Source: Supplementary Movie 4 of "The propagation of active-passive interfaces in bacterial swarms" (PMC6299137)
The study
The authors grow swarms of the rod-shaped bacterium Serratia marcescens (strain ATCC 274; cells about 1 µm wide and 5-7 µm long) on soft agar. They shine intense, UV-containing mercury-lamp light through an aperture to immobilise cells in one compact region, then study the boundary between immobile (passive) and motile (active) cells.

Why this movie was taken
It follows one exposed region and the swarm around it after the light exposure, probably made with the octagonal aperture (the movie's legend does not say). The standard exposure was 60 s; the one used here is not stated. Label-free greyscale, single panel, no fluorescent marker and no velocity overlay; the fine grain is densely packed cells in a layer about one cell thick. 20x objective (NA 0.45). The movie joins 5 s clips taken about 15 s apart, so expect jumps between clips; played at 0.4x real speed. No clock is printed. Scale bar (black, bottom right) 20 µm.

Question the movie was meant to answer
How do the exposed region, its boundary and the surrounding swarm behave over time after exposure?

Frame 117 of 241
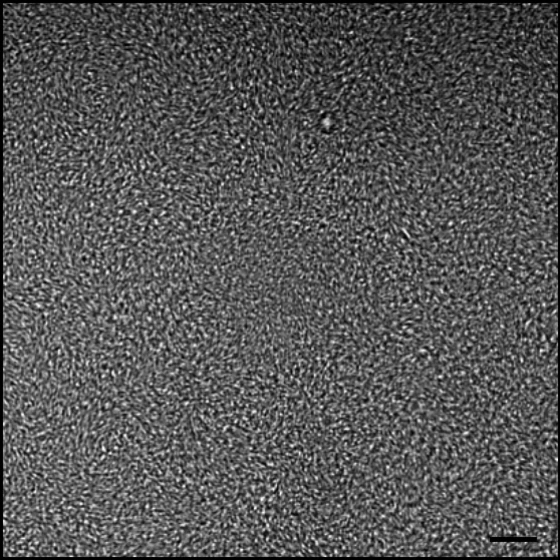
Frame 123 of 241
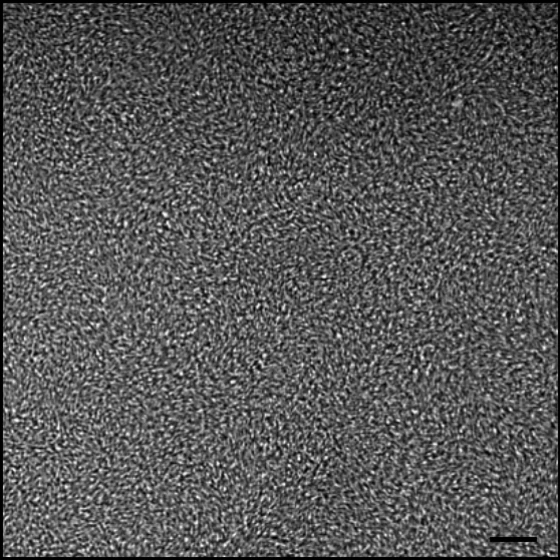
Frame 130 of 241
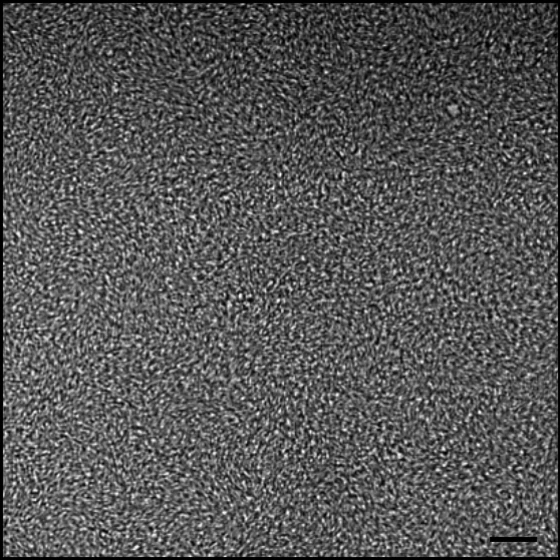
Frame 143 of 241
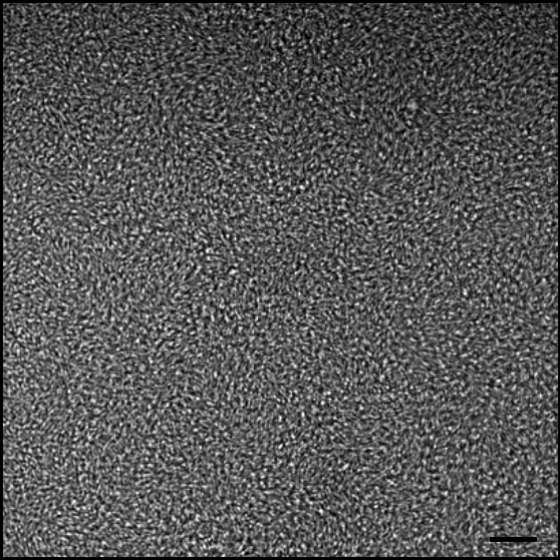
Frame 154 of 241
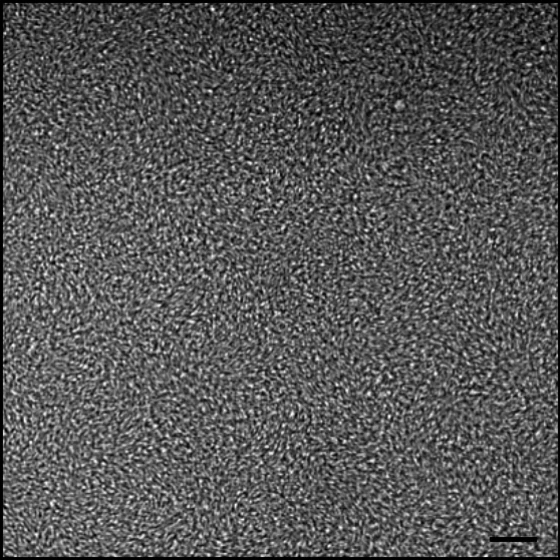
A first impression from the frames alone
A soft, creeping intermediate lies between the jammed core and the free swarm. The notes find no fixed rigid centre in the fourth clip, but cells in this patch move at about an eighth to a tenth of the surrounding rate, rising to about a fifth, while exchanging neighbours. The core therefore does not simply erode to nothing: its last part yields throughout. Possible causes are a minimum size below which passive rods cannot stay locked, infiltration of active cells past a fluidising fraction, or gradual return of propulsion. The patch also shifts bodily by 1-2 µm, which the rigid core did not do.

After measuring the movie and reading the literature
Last remnant is probably the merging soft rim
After light freezes a patch of swarming bacteria, its last remnant, about 40 µm wide in this one movie, flows slowly instead of staying rigid, with motion closely resembling the soft rim seen around the patch from the start, so it is probably that rim closing in rather than a new stage.

Not testable here: the transition falls in an unfilmed gap, single cells are not resolved, and only one other movie follows a dissolution to its end. What follows is one event plus that partial replicate.

The reader is right about the pixels. In 3 of 3 earlier clips the exposed cells form a rigid block: texture is still 99% correlated after 30 frames, and the block shrinks from 86 to 70 to 44 µm. In the fourth clip a patch about 40 µm wide loses its texture over some 4-6 frames, whereas the swarm does so in one or two. It moves at 6-16% of swarm speed, then 21-28%. Allowing for translation does not restore the match, so neighbours are exchanged. Background in 6 of 6 clips and an unexposed swarm show nothing similar. The patch is not steady: its peak correlation falls from 0.90 to 0.48 within the clip. 'Creeping' is relative: a frame is about 20 ms, so the patch moves several µm per second (inference).

That the core does not simply erode is weaker. A rim with similar intermediate motion surrounds the core in all three earlier clips. Rim and patch pixels matched for one-frame correlation have similar variability (0.061-0.066 against 0.067) and four-frame correlation (0.50-0.55 against 0.42), and neither is a mixture of stopped and free texture. The rigid area extrapolates to zero before clip 4. So the patch is probably what remains when the rims meet.

Some measurements pull the other way. The patch relaxes faster than any rim, and its starting radius, 20 µm, exceeds the 8-12 µm rim widths before it, so the rim must also widen. Core shape gives only a third of the offset.

Movie 2, at another dose, shows the rigid core shrinking from 43 to 7 µm over 24 s without a jump. Its centre loosens, over 8.5 s, as the core goes from about 30 to 16 µm. This argues against a large critical size but not against one near the rim's width. Returning propulsion is unlikely, since softening starts at the edge and recoverable cells restart within seconds; it is not excluded.

The paper plots the main fact: Fig. 2c has a late intermediate centre, and Fig. 2e and the text report thickening once width reaches radius, although its velocity measure still shows a nearly passive centre at 40 s. It does not, where read, describe motion inside the remnant. Overall: real, probably a diffuse interface consuming its own core, and modest in interest.

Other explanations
1. Minimum size below which passive rods cannot stay locked: about 15%. For: no rigid centre in clip 4 (1 of 1); early loosening in Movie 2. Against: smooth rigid-core shrinkage to about 10 µm in Movie 2 with no jump, close to the resolution there. A threshold at or below the rim width cannot be told from the main explanation.
2. Infiltration of active cells past a fluidising fraction: not excluded, and compatible with the main explanation as the content of the rim. For: texture contrast at the patch centre is 0.232, against 0.178 in the rigid core and about 0.25 in the swarm; contrast may also follow alignment or motion. Direct test (labelled cells) cannot be run on these movies.
3. Gradual return of propulsion: about 7%. Against: softening starts at the edge while the interior stays rigid; the supplement says recoverable cells restart suddenly, typically within 5 s, and 60 s-exposed cells stay passive for 60-300 s. Not excluded: this movie's dose is not stated and single cells are not resolved. The decisive test (isolated exposed cells) is not available.
4. Artefact (drift, focus, splice, blur): under 2%. Background in the same frames decorrelates normally and controls are negative.
5. A special off-centre yielding site: not required but not fully explained. Eroding the clip-3 core mask inward by 10.6 µm moves its centroid from y=286 to y=278, while the patch is at y=260-264. Shape gives about a third of the offset; the rest is uneven erosion or advection (inference).

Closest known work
PMC6299137 (source, opened): nearest. Same system; plots an intermediate centre and a width reaching the radius. Left over: the motion inside the remnant and its comparison with the rim.

PMC9633806, Surface melting of a colloidal glass (opened at passages): a layer at bulk density but with faster dynamics lies next to the rigid glass, tens of particles thick. Same: graded mobility at a melting surface. Differs: attractive colloids in quasi-equilibrium, no active flow, no finite core melting through.

PMC8748659, fluid swarm of micro-swimmers (opened at passages): active-passive mixtures rearrange and corral passive particles, the opposite outcome.

Eight searches returned no other open paper on dissolving light-stilled swarm domains. A later paper by the same group on light exposure of swarming Serratia is recalled only; a title search did not return it, so it is untested.

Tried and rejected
Splice and drift artefacts. Blur or stop-go mixing of rigid and free texture (rejected by the lag-1 to lag-4 relation). Rigid-body drift as the cause of decorrelation (rejected by registered matching). Swarm slow spots as false positives (rejected in background and Movie 1). Abrupt yielding at large size (not seen in Movie 2). Core shape as the full cause of the offset (explains about a third). The first area script failed on an indexing error and was rerun. Background PIV is weak: only 27-47% of vectors pass a 0.5 correlation cut, so swarm speed and all speed ratios are approximate. The Movie 2 test point was chosen after seeing where the core survived longest. Movie 2 samples at 0.85 s and cannot resolve relaxation as fast as the clip-4 patch.

